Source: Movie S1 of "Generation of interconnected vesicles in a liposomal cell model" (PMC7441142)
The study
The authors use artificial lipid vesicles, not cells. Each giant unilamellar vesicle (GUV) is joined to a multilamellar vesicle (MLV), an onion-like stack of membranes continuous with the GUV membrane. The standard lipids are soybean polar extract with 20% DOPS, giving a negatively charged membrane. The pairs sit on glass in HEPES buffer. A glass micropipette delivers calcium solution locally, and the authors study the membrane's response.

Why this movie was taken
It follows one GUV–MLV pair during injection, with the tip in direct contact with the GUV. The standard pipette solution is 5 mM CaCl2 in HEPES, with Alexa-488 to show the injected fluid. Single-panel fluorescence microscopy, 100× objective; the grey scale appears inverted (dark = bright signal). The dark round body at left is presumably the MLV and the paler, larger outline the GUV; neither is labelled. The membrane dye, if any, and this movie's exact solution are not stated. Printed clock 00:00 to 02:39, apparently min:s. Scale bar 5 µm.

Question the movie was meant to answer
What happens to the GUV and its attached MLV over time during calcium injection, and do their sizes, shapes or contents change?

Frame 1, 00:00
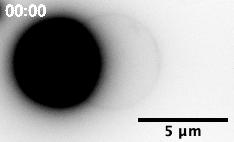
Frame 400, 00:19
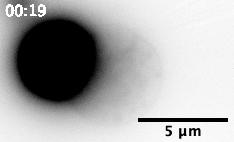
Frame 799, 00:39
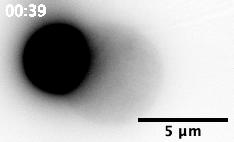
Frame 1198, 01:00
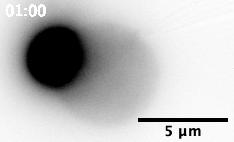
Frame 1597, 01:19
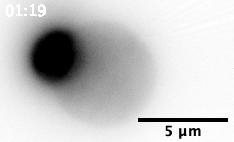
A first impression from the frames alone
The GUV lumen fills slowly, unevenly and from the MLV side, which does not fit freely diffusing injected dye. Seen: after contact at about 00:04 a band and then a grainy haze spread from the dent and MLV side. The far side is still paler at 00:09-00:19, and the filling is nearly even only by about 00:36-00:40. Established: a small soluble dye mixes across a 5 µm water-filled lumen in well under a second. Inference: a gradient lasting tens of seconds points to slow, tangled or bound carriers, such as inward tubes, folds or crowded small vesicles, with much of the source near the MLV junction rather than the tip. This weakens the trapped-dye explanation the notes left open for the early filling. It does not exclude some dye, or early MLV glare near the junction.

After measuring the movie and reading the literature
Vesicle fills from the pipette tip inward, slowly
In one filmed artificial cell, touching it with a calcium-filled pipette makes its interior fill over tens of seconds with a grainy cloud that first appears at the pipette tip and then builds up beside the attached lipid store, as expected if the paper's chains of small linked vesicles are piling up inside rather than loose dye spreading.

The movie cannot identify what carries the signal: there is no second dye, bleaching test, calcium-free control or second movie. What follows is one vesicle pair.

A pipette touches an artificial vesicle (GUV) joined to an onion-like lipid store (MLV) and pushes calcium solution against it. The first reader saw the interior fill slowly and unevenly from the MLV side, and argued that loose dye would not behave so.

Slow, uneven filling is real. After subtracting the MLV's glow, measured on its free side, and the pre-contact image, the far half carries only 0.11-0.14 of the near signal from 5 to 13 s, 0.46 at 19-22 s, and levels at 0.66 from 36 s. Regions outside stay within 2 units while the lumen gains 30-58. Free-side glow falls throughout, and no display jump falls in the window.

The stated origin is only half right. Of 107 lumen patches, the first seven to brighten, at 4.5 s, all lie within 0.72 µm of the tip and at least 1.76 µm from the MLV. A jet then reaches the MLV side by 5.1-5.4 s, while MLV-adjacent patches off its line wait until 10.8-15.9 s. Against a purely tip-led account, onset follows tip distance only at a low threshold (0.66 versus 0.03 for MLV distance); at a high threshold it follows MLV distance (0.38 versus 0.05). The near-MLV patch also reaches half its final level before the dent does. I read this as arrival at the tip and pile-up at the MLV; residual glare or a second source there could contribute. Some earliest signal may be indented membrane.

The physical argument holds as inference: a small dye crosses 3 µm in tens of milliseconds (established), so differences lasting ten seconds need packaged or bound material. The cloud is grainier than the lumen before contact, but single vesicles could not be resolved or tracked.

The paper already supplies the answer. Interconnected vesicles form one by one at the tip, grow inward and fill the interior using MLV lipid; this movie is cited for exhaustion of that store. The schematic shows the tip-first chain, and stills show packed vesicles beside the MLV with lumen left empty. 'Crowded small vesicles' is therefore probably correct, but not new. Related papers make single inner vesicles with a needle or inward tubes by deflation.

Only the sequence of jet, build-up at the MLV and back-fill is unreported. The bright MLV resembles the FM1-43 image, so the signal may be membrane rather than injected fluid. The finding is ordinary and mainly a consistency check on the paper's mechanism.

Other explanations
Shares of the remaining 15%:
1) Unpearled inward tubes or folds from the tip rather than IVs: 7%. Same slow tip-led filling, not separable at this resolution; the paper assigns tubes to contactless injection.
2) Much of the material emitted at the MLV junction (first reader's source): 5%. For: high-threshold onset and half-time favour the MLV side. Against: first signal is at the tip, and MLV-adjacent patches off the jet line fill at 10.8-15.9 s. The MLV as lipid supply through the GUV membrane is the paper's claim and is compatible with tip-first.
3) Free soluble dye in the lumen as main cause: 2%. Against: a small dye mixes over 3 µm in tens of milliseconds (established), yet far/near stays 0.11-0.14 from 5 to 13 s. A minor dye share is not excluded.
4) MLV glare or display scaling: 1%. Against: free-side halo falls while lumen rises; no display jump in the window. Residual glare can raise near-MLV values and may contribute to the MLV-distance correlation and to the 0.66 plateau.

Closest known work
Nearest: PMC7441142 (source, opened), same system, event and mechanism; lacks filling kinetics. What is left as new is only the regional filling sequence in one vesicle. PMC4021875 (opened in passages): needle pressed on a giant vesicle leaves inner vesicles holding needle fluid; one at a time, no calcium, no chain. PMC3211838 (opened in passages): pipette-inflated daughter vesicle inside a mother vesicle joined by a nanotube; single vesicle. PMC6081385 (opened in passages): charged GUVs with inward nanotubes filled with outside solution; triggered by deflation. The authors' contactless calcium study (ref 20) was not found in the searches and not read.

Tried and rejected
MLV glare as main cause: rejected by halo subtraction, raw differencing and the falling free-side halo. Display change: none in window. MLV junction as the starting point: rejected by the first-patch test, though not as a place of accumulation. Purely tip-distance-ordered filling: rejected by the threshold sweep. Bead tracking by texture correlation: failed, and had no positive control, so says nothing about bead size or mobility. Grain background test rules out camera noise only. Six literature searches found no separate report of filling kinetics for calcium-driven IVs; limited search.

